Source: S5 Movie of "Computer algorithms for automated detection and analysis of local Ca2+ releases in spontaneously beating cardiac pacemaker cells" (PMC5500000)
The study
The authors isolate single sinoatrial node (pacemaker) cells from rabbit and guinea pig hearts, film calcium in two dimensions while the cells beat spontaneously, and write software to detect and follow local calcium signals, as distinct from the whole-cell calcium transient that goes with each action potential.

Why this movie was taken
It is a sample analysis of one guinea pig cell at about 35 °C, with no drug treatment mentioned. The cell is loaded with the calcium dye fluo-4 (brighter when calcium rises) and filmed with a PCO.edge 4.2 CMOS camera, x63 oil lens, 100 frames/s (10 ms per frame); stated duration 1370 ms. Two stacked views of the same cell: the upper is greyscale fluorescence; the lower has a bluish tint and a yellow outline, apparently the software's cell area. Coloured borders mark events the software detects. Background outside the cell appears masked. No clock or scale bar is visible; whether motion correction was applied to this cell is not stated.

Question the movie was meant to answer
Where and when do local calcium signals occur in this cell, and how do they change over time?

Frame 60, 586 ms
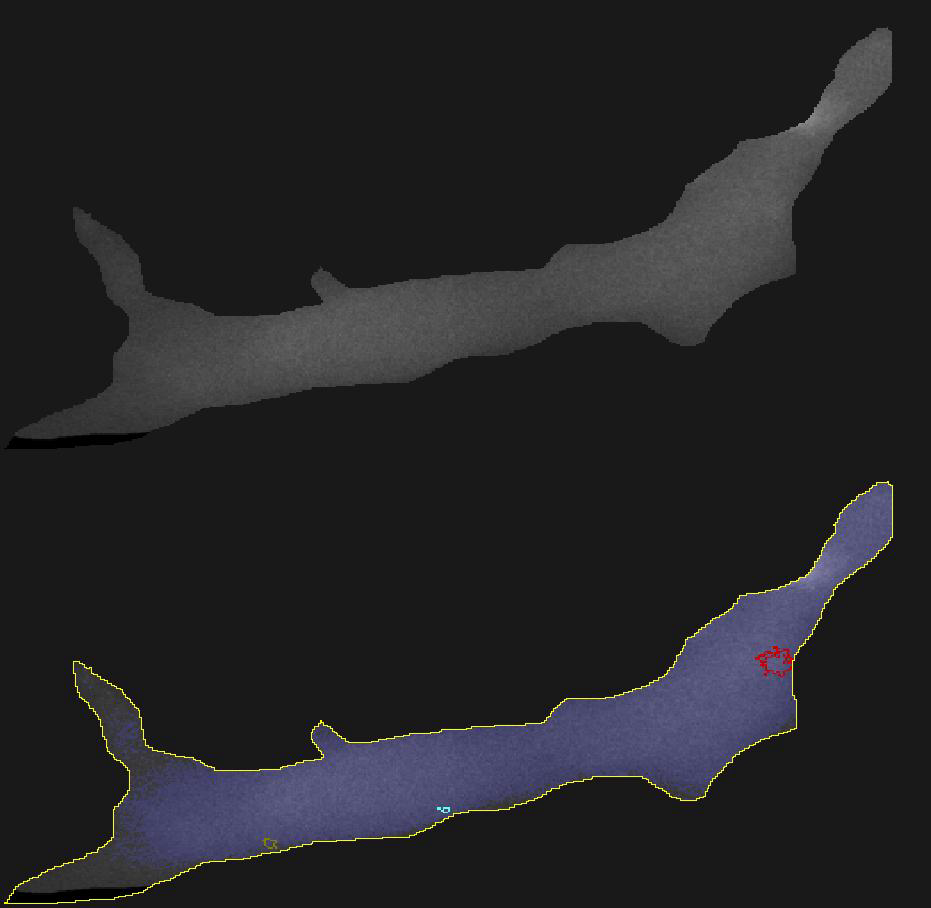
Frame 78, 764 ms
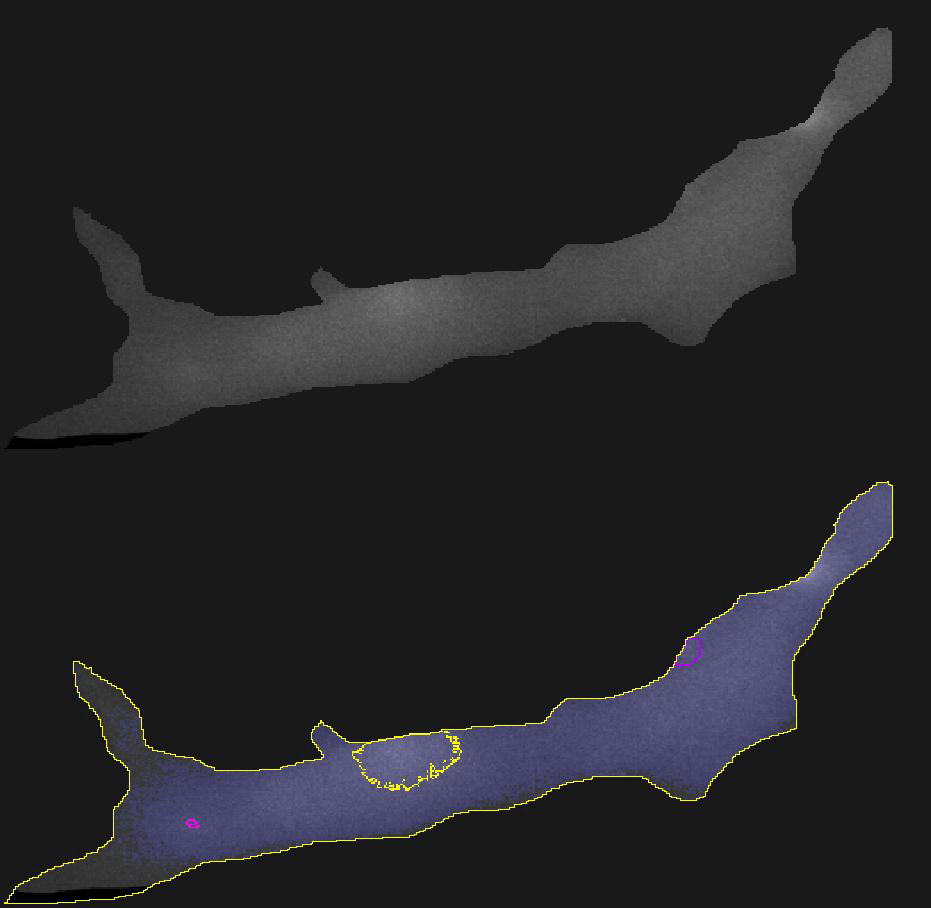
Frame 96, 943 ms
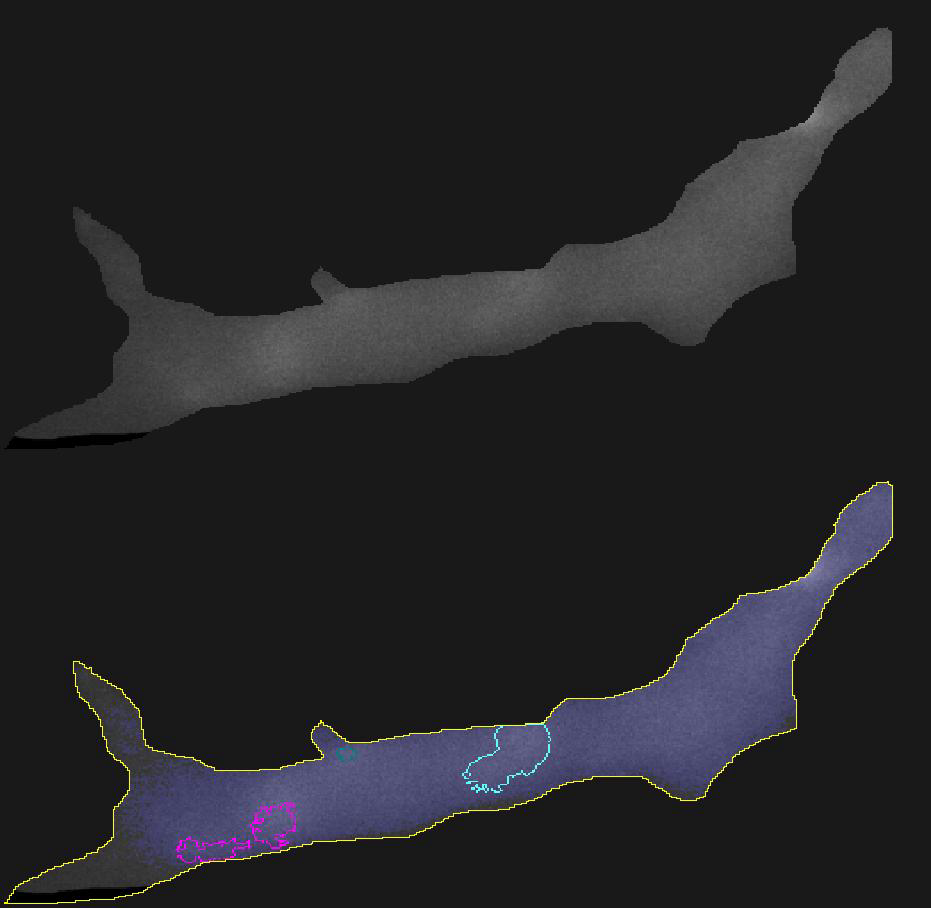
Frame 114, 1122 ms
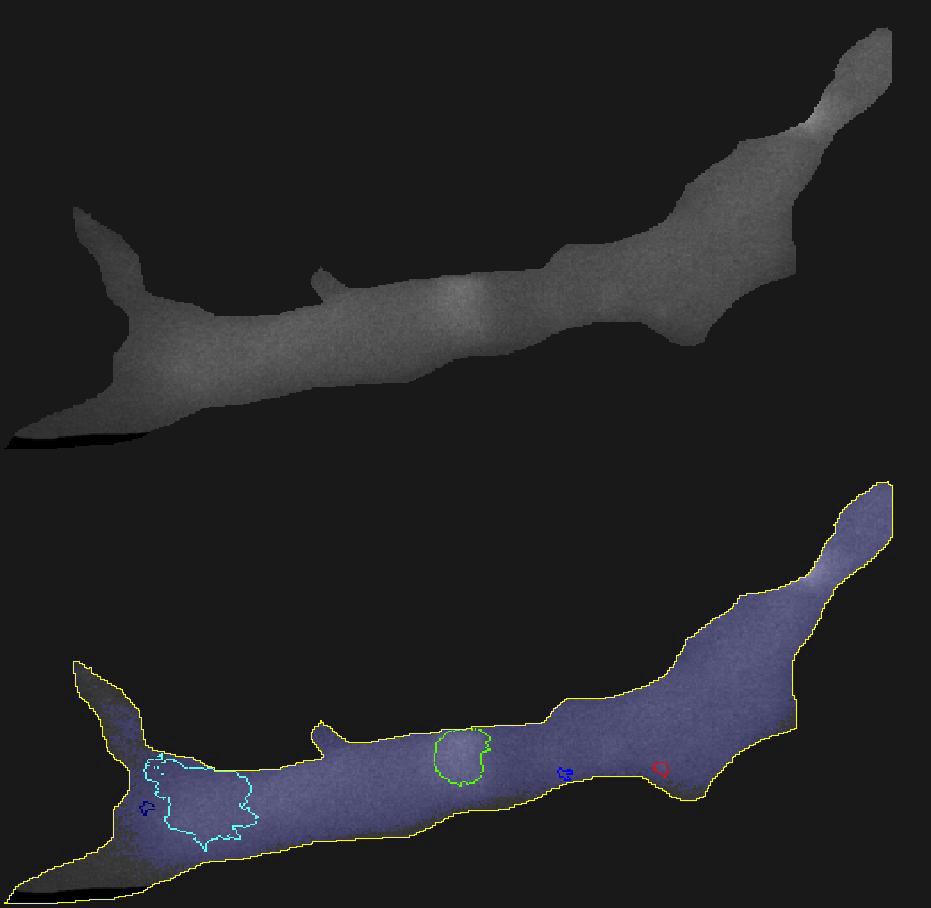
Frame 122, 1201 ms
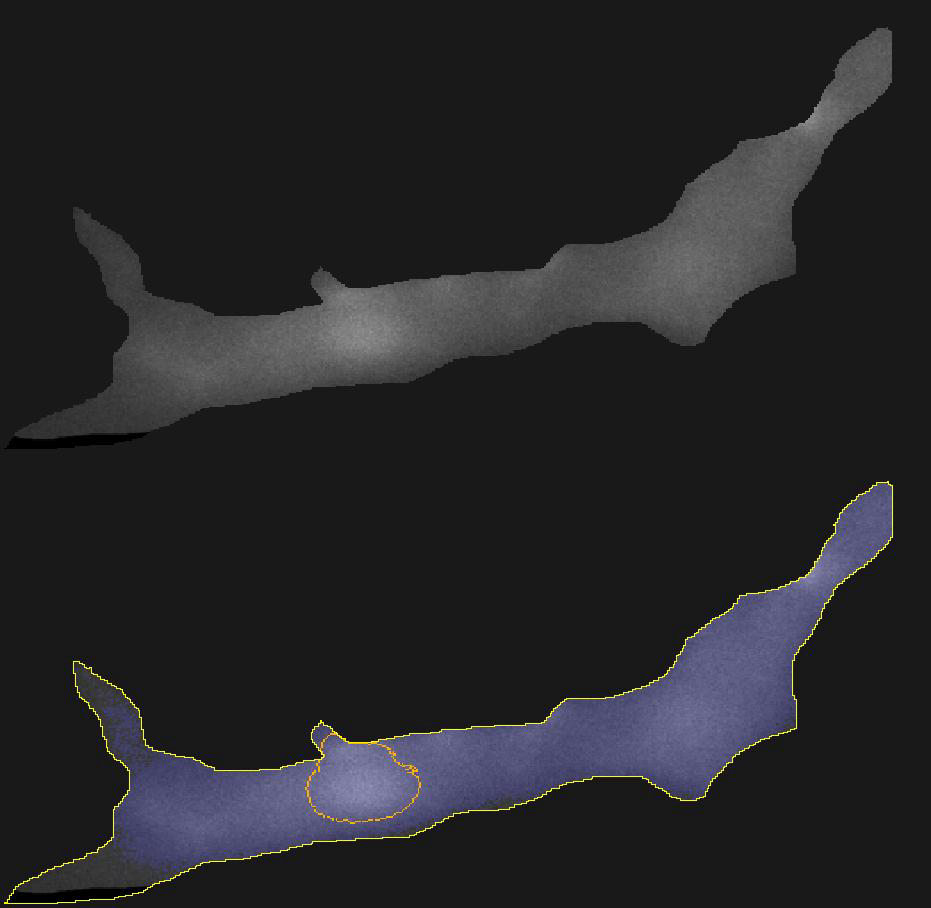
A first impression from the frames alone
One release appears to turn back across the shaft, skirting the patch that had just fired. Seen: release starts near the upper margin in mid-shaft (884-893 ms), then is strongest farther toward the broad end (933 ms). At 943 ms its outline stretches diagonally down and back toward the fork, and at 973 ms the remnant carrying the same software colour lies deeper in the shaft, roughly beneath the first site. My notes recorded only a shift and a merger. Known: ryanodine receptor clusters are refractory after firing, so propagating release cannot immediately re-enter them. Inference: the release may have curved around just-fired clusters, a small partial re-entry within one pacemaker cell. The 973 ms remnant is weak, so diffusing calcium or a separate late release could give the same path.

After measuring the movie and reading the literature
Calcium release turns back past a spent patch
In one beat of one heart pacemaker cell, a small calcium release started beside a patch that had just fired and then spread back underneath that patch, leaving the patch's core dark; whether the patch was dark because it was spent is not settled.

Between beats, a pacemaker cell releases calcium in small patches that can trigger neighbours. The reader suspected that one release turned back across the cell, skirting a patch that had just fired. The turn is real, in one event of one beat, but it belongs to the second of two releases, and the reason for its path is not established.

In the unmarked view, patch A near the upper margin rises at frame 90.5. Patch B, about 6 um toward the broad end, rises at 92.55 while A is still bright. The strip between stays comparatively dim until about 94.5, and the software outlines them separately. B may have ignited by chance. Release then reaches the margin above B (93.9), mid-shaft (95.4) and a spot below A (97.2), in a smooth gradient round A's lower edge, at about 125-155 um/s depending on an unresolved scale.

Spreading calcium alone falls short: even at 300 um2/s it gives 0.09 in mid-shaft and 0.04 at the low spot, against 0.21 and 0.13. Frame-by-frame balance shows fresh release at both, about ten times quiet-period noise, and none at A's centre. Chain triggering by calcium is the best inference.

Was A bypassed because it was spent? The tests disagree. Over the whole movie, recently fired places were no less likely to carry an arriving front (0.21 against 0.17; 12 frames lower, 13 higher), and in this event the difference was inconclusive. Nor was A wholly avoided: 136 of its 383 pixels became active again. In favour, only 4 of 84 pixels in its strongest core did so, against 60 of 115 at its weakest edge, and a stricter count of strongly fired places also favours refractoriness (18/220 against 2354/11116). That count was chosen after the null, rests on few frames, and the core is also farthest from B. Spread stopped on B's other side too, without strong recent firing. Uneven release sites remain the leading alternative, and widefield imaging cannot exclude passage at another depth.

The paper prints frames 95-98 of this event in Fig 4 as 'Separation', without A or the turn. Figs 2, 3, 5, 6 and 7 and both tables add no account of its path. Models describe propagating, separating releases and refractory-dependent circulation. What is left as new is the measured order of one local wave. Many beats, with a threshold for 'strongly fired' fixed beforehand, would settle the cause.

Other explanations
1) Diffusion only: about 5%. Against: sources at mid and low, passive prediction too small. 2) Coincident late release at low, joined by the linking rule: about 15%. For: low is weak, clear source in one frame only, and new foci arise elsewhere at about 0.002/um2/frame (18 foci). Against: intermediate site fires in order. 3) B ignited independently of A: about 55%. For: that background rate (inference) and a dim gap between them; this would not remove the turn from B to low. 4) Path set by uneven release sites or distance instead of refractoriness: about 60%. For: failed spread to the right, null test. Against: core and strong-firing counts, post hoc. 5) Different depths in a widefield projection: cannot be excluded. 6) Display or software artefact: about 2%.

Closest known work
Nearest: PMC5500000 (opened): the same event, printed as 'separation'. Left as new: the activation order, the source test against diffusion, the preceding patch A and the bypass of its core. PMC5562330 (opened by keyword): simulated LCRs that propagate, collide and separate; turning past spent sites did not surface. PMC11592670 (opened by keyword): RyR cluster network and CICR with refractory clusters colour-coded in model videos; framework only. PMC3429053 (opened by keyword): modelled atrial ping waves with refractoriness, said not yet visualised; sustained circulation, other cell type. PMC5612473 (opened by keyword): 2D LCRs in guinea pig SANC; no such path surfaced. Single-cell spiral calcium waves are recalled from memory and were not found by my searches: a lead only.

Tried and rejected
Diffusion only (rejected). One release from A (rejected). Closed re-entry (rejected: A's centre has no new source until a weak 0.03 at frame 105). Complete avoidance of A (rejected: 136/383 pixels active again). Movie-wide refractory test: null. Stricter strong-firing version: in favour, but thresholds chosen after the null and few frames. Pixel re-firing intervals reach down to 3 frames and give no clean refractory period. S3 tracks too noisy for a fair negative. Coarse-step high-D simulations unstable, rerun.

